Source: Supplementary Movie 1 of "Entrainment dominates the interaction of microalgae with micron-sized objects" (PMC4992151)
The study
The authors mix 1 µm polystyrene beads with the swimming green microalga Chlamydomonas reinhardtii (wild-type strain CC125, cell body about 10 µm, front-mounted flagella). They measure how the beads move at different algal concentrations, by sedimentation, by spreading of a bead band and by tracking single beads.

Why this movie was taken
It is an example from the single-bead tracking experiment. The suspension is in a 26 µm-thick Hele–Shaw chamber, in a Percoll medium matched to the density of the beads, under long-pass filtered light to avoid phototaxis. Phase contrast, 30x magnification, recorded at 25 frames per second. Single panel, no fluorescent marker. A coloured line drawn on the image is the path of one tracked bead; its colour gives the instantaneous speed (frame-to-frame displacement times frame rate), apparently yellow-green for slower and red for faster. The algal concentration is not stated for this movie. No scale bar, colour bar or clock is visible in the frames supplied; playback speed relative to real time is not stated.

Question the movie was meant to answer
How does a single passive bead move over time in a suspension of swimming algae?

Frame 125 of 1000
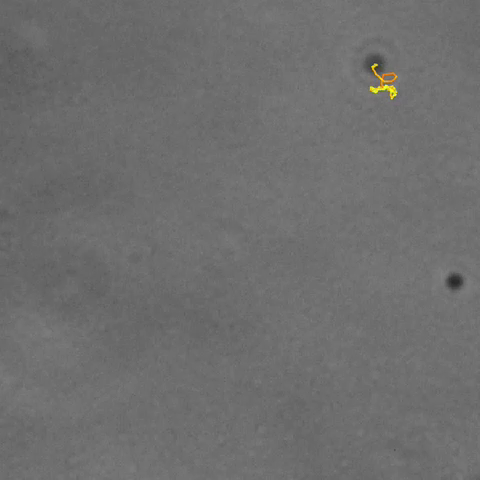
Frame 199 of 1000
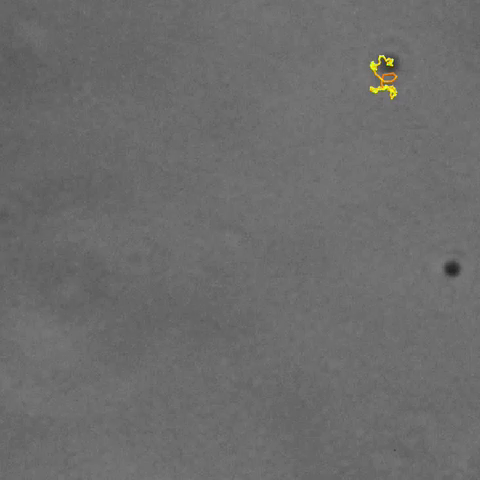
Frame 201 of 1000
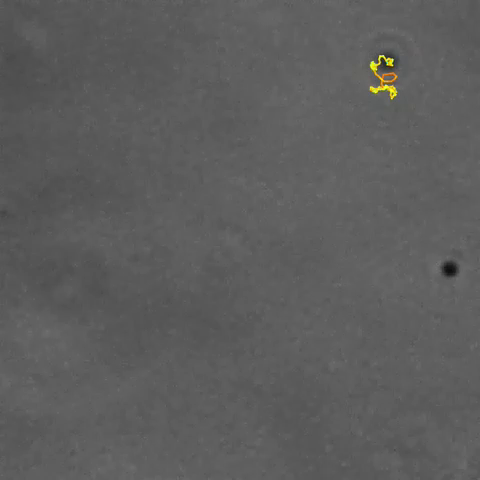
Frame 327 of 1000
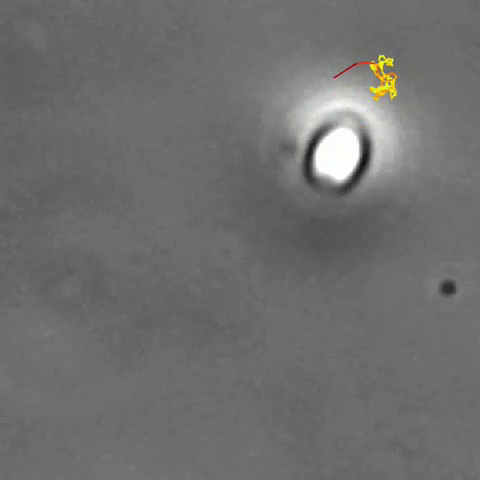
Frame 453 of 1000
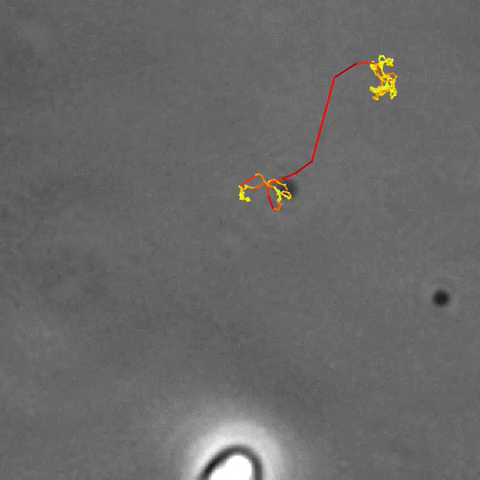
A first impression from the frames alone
An alga carries the bead with it, and one carry outweighs all of the bead's earlier wandering. Seen: the bead leaves a knot it had occupied for about 320 frames, keeps pace with the cell for several pictures as a blurred spot against its flank (frame 327), and settles about ten apparent bead widths away, nearly three algal bodies. Known: far-field theory of passing swimmers predicts mostly closed loops, like the one at frames 105-115, and does not predict co-moving transport. Inference: slow fluid next to the cell surface, or the flagella, holds a bead met near head-on. Rare carries of this kind could then dominate long-term spreading. This is probably the event the movie was chosen to show, but the background does not explain it.

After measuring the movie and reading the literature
Swimming alga carries a bead: paper's main result
A swimming alga pushes a small bead along and leaves it several times farther away than the bead had wandered before, which is the very effect the source paper is named after and measures in full.

The tests that could not be run come first: there is no alga-free movie, flagella and flow are not visible, and one bead cannot show that carries dominate spreading in general. That general claim rests on the paper.

The event itself is real. The tracked bead wanders in a patch 46 px across for about 320 frames. An alga enters from the right; the bead moves ahead of it, lies on its flank at 325-327 and is behind it by 331-333. By 343 it is about 175 px away, nearly four times the width of all its earlier wandering and about three algal bodies. The second bead moves 5.7 px meanwhile, which excludes drift. Of nine cell-track fragments within 150 px of the bead, only this one, the closest at 52 px, goes with a move over 100 px; the others go with 15-44 px. The counter missed a second, shorter carry at about 975-987.

Several measurements narrow the reader's account. Speeds match in only three decoded frames. About 75 px of travel comes after the cell has passed. The long straight red segment bridges lost tracking and is not the bead's path. The share of summed squared displacement in the block holding the carry ranges from 37 to 78% with block length and start: large, but loosely fixed.

Both other movies show one carry each. Movie 3 shows the bead at the front, then beside the body, then left behind; Movie 2 shows a bead moved about 80 px as a cell passes. These are examples picked by the authors.

Entrainment is the best explanation. The sequence is seen; why the fluid or flagella hold the bead is untested here and, by the authors' own statement, not pinned down.

It is the paper's headline. The title says entrainment dominates, and the text presents this movie as a typical trajectory with rare jumps, gives their lengths, durations, waiting times and head-on requirement, and ties them to a diffusivity more than 40 times that from short tracks. Figures 2, 3 and 4 plot this. Supplementary Figure 6 contrasts a jump with a loop, and its own jump has a straight piece and missing mid-jump points. The checks the reader proposed, including high-speed film, are essentially the published work.

A possible backward step at 327-331 remains, from two positions around a hidden frame. It is too weak to claim.

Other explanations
1. Track jumps to another object: under 2%. For: tracking is lost for about six frames. Against: a spot is seen in every other decoded frame of the event and one like bead is there afterwards; the second bead stays in view.
2. Unclosed far-field loop: about 2%. Against: the eight other close track fragments go with 15-44 px, and this bead reaches the flank.
3. Brief sticking to cell or flagella: under 5% as the main cause. Against: the bead moves along the body and is released, here and in Movie 3. Brief flagellar contact cannot be excluded.
4. Wake dragging as the main cause: about 5%. For: about 75 px of travel occurs with the bead behind the cell. Against: the bead first moves about 115 px from its start while ahead or beside it; the authors report no wake dragging among hundreds of events. A wake contribution to the last part is not excluded.
5. Drift: excluded by the second bead.

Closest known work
PMC4992151 (opened): the source, same movie and same claim; nothing is left as new except possible details of one event.
PMC13014229 (opened at passages): cites the source for entrainment of nearby colloids; studies collective transport by bioconvection.
PMC10723115 (opened at passages): tracer theory; only its citation of the source was returned.
PMC11509676 (abstract only): colloids among bacteria.

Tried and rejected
First tracker locked on to the overlay (313-321 and after about 500). Repaired; still wrong at 971 and doubtful around 957-973, so a block value of 82 px near 961 is not trusted.
Micrometres: taking the cell as 10 um gives about 30 um; 0.25 um per camera pixel gives about 44 um. At that scale and 25 fps the alga would swim near 180 um/s against a reported mean of 49, so movie scale or playback is uncertain.
My earlier wording that the bead was ahead or beside the cell for nearly all the travel is narrowed: about 75 px follows the passage.

